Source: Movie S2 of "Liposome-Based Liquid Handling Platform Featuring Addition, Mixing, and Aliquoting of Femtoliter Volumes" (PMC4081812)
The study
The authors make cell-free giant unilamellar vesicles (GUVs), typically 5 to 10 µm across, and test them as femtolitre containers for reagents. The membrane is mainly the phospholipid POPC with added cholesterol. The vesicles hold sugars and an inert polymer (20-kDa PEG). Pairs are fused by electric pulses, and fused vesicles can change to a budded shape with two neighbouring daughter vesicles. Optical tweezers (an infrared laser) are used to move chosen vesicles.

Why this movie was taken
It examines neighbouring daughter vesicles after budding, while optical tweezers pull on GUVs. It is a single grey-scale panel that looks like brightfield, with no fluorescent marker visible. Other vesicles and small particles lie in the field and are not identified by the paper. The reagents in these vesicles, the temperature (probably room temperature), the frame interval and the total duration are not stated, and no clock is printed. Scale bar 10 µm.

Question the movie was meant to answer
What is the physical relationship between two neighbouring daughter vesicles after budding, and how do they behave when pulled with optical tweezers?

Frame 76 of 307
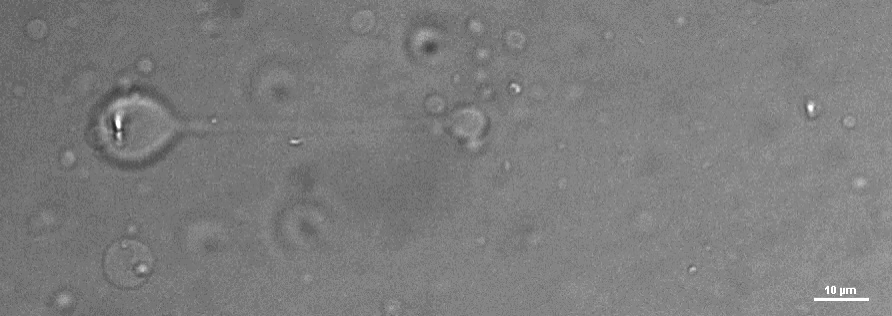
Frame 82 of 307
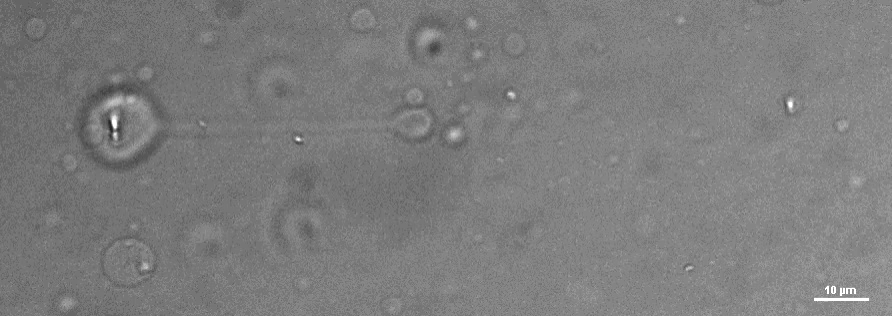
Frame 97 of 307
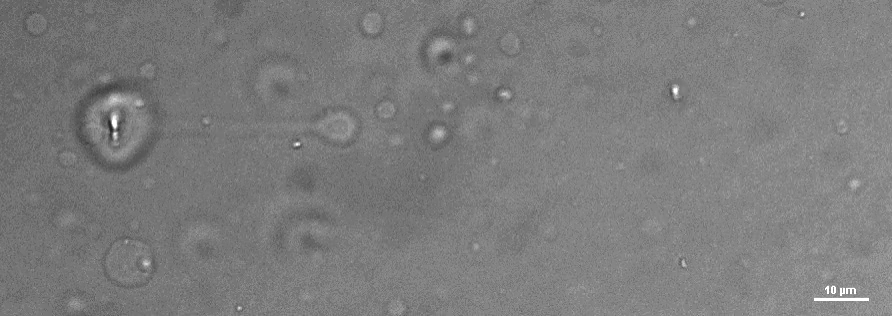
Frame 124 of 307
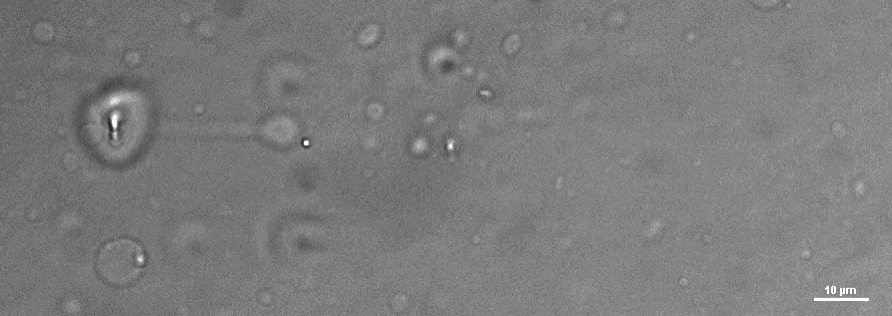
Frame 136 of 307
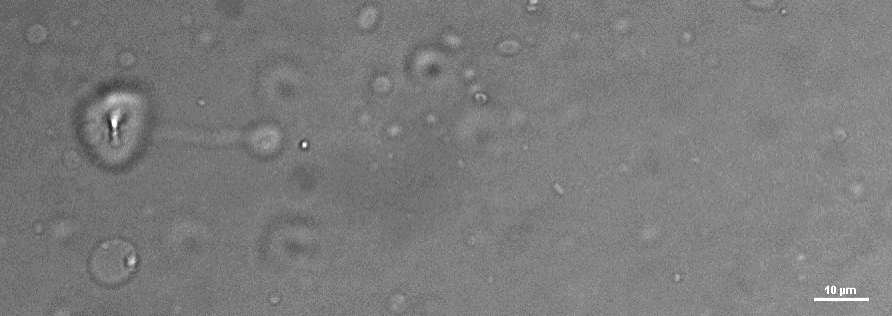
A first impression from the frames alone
The wide slack tube would hold a large share of the pair's membrane and fluid, so the area-volume budget may not close. Frames: after recoil the tube is a two-edged band apparently about 2 µm wide, while the daughters shrink only slightly in outline. The small one appears nearer 6 µm when slack and 7 µm when stretched. Idealised geometry: a cylinder 2 µm wide and about 40 µm long has roughly 250 µm² of membrane and 125 µm³ of fluid. That volume is comparable with the whole small daughter, and the area is about half that of a 13 µm sphere. A 0.1 µm tube 110 µm long would hold only about 35 µm². Inference: either optical blur strongly exaggerates the band, the stretched tube is much thicker than 0.1 µm, its swellings store much of the lipid, or the daughters supply considerable area and fluid through open necks. The last option would mean that the lumens communicate, which the movie does not otherwise test.

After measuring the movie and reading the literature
Vesicle-linking tube looks wider when shorter
In one pair of daughter vesicles the membrane tube looks wider when it is shorter, and because it is never both 2 µm wide and 40 µm long, the images do not force the large membrane and fluid deficit that the first reader feared.

What cannot be settled comes first. The test that matters, true tube radius with 3D daughter volumes and a lumen dye, cannot be run on this movie. The focus test that could be run is mixed: length and edge blur change together (r -0.92 to -0.95), and in one of three passages they cannot be told apart. Everything below is one vesicle pair.

After budding, two daughters are pulled apart and prove to be joined by a membrane tube. The first reader saw a slack tube about 2 µm wide and 40 µm long and argued that the daughters could not pay for it.

The band is real: its contrast is more than twice that of blank parallel lines in 51 of 52 images. But the two dimensions belong to different moments. The bright core is 1.3 µm wide at 31 µm, and reaches 1.8 µm or more in four images, all at 16-17 µm. The dark-edged band is wider, but the dark ring of the large daughter also lies 1.1 µm outside its edge. The reader's geometry would be impossible for these daughters (1019 µm³ to be enclosed where at most 708 fits), and none of the 52 images shows it.

The tube widens as it shortens in three of three passages. Below 35 µm the exponent is -0.89±0.07 in the first recoil, close to the -1 of constant area, but -0.68±0.22 in the drag and -0.44±0.23 in the second recoil. A fixed area plus an optical floor beats constant width in all three, with areas of 89, 50 and 74 µm². These differ, and widths at equal length differ too. With blur included the exponents are -0.89±0.17, -0.60±0.19 and 0.01±0.30.

If 75-100 µm² is kept, the tube would be 0.24-0.32 µm wide when stretched to 100 µm, and shortening would draw 24-42 µm³ from the daughters, 2-4% of the large one, too little to measure here. The large daughter is round when stretched and misshapen when slack, as that predicts; its apparent shrinkage is mostly edge broadening. Recoil speed does not follow the simplest fixed-area law. Flow through open necks is suggested by the cones at recoil but untested.

The paper calls it a narrow lipid tube and measures nothing on it; its figures add nothing. The nearest opened study found the opposite width trend for thin tubes. The two other movies show no stretched tube.

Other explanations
1. The budget truly fails for a 2 x 40 µm tube. That geometry would leave 384 µm² of membrane to enclose 1019 µm³; one sphere of that area holds 708 µm³. Against: 0 of 52 measured images has that width and length together. About 0.05.

2. Blur or height change makes most of the widening. For: blur index tracks length (r -0.92 to -0.95) and removes the length effect in recoil 2; frames 184-190, with a visibly sharper small daughter, are narrower (1.0 µm) than frame 103 (1.16) or 289 (1.35) at similar length. Against: the length effect survives in recoil 1 (-0.89±0.17) and the drag (-0.60±0.19). About 0.25.

3. Area is exchanged with the daughters as tension changes, so tube area is not fixed. For: edge diameters fall 0.4-1.2 µm on recoil and return; the small daughter falls by about 0.5-1.3 µm; areas differ between passages. Against: the large dark ring barely moves between stretched and slack states. About 0.2.

4. Swellings or nested membrane hold the lipid. For: blobs ride on the stretched tube, and the one beside the large body is gone once the cone forms at frame 73. Not separately measurable. About 0.05.

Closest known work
Nearest: PMC3211838 (passages opened). Same: a membrane tube between two vesicles, radius followed against length. Different: tube inside a mother vesicle on a pipette, radii near 0.05 µm, and it gets narrower as it shortens. Left as new: apparent widening on shortening in a free, depletion-budded pair, in one example.

PMC6465328 (passages opened): deflated giant vesicles store excess area in tubes of about 0.55 µm; same bookkeeping, but not tubes linking daughters.

PMC8564416 (passages opened): nanotubes as area reservoirs recruited by tension, reversible; internal tubes.

PMC8832490, PMC3879231, PMC6334941: search results only. The group's earlier budding paper (their ref. 22) was not found.

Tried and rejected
Outline-area diameters rejected for frames 46-70 and 250-262, where the left edge jumps to trap glare; replaced by sector fits. Small-daughter tracking failed at 67, 154-172 and 259-265; dropped, with 70, 304 and 307, from widths. Dark-to-dark spacing and steepest-slope width rejected (offset; noise). Null lines sometimes show FWHM of 1-2 µm, so width is used only with contrast above null; null width falls rather than rises as the tube shortens (r with log length +0.18 to +0.54). Earlier claim that the shallow slope of recoil 2 came just from the optical floor is withdrawn: it stays -0.44±0.23 at matched lengths. Recoil speed does not support the simplest fixed-area law; there is no clock.

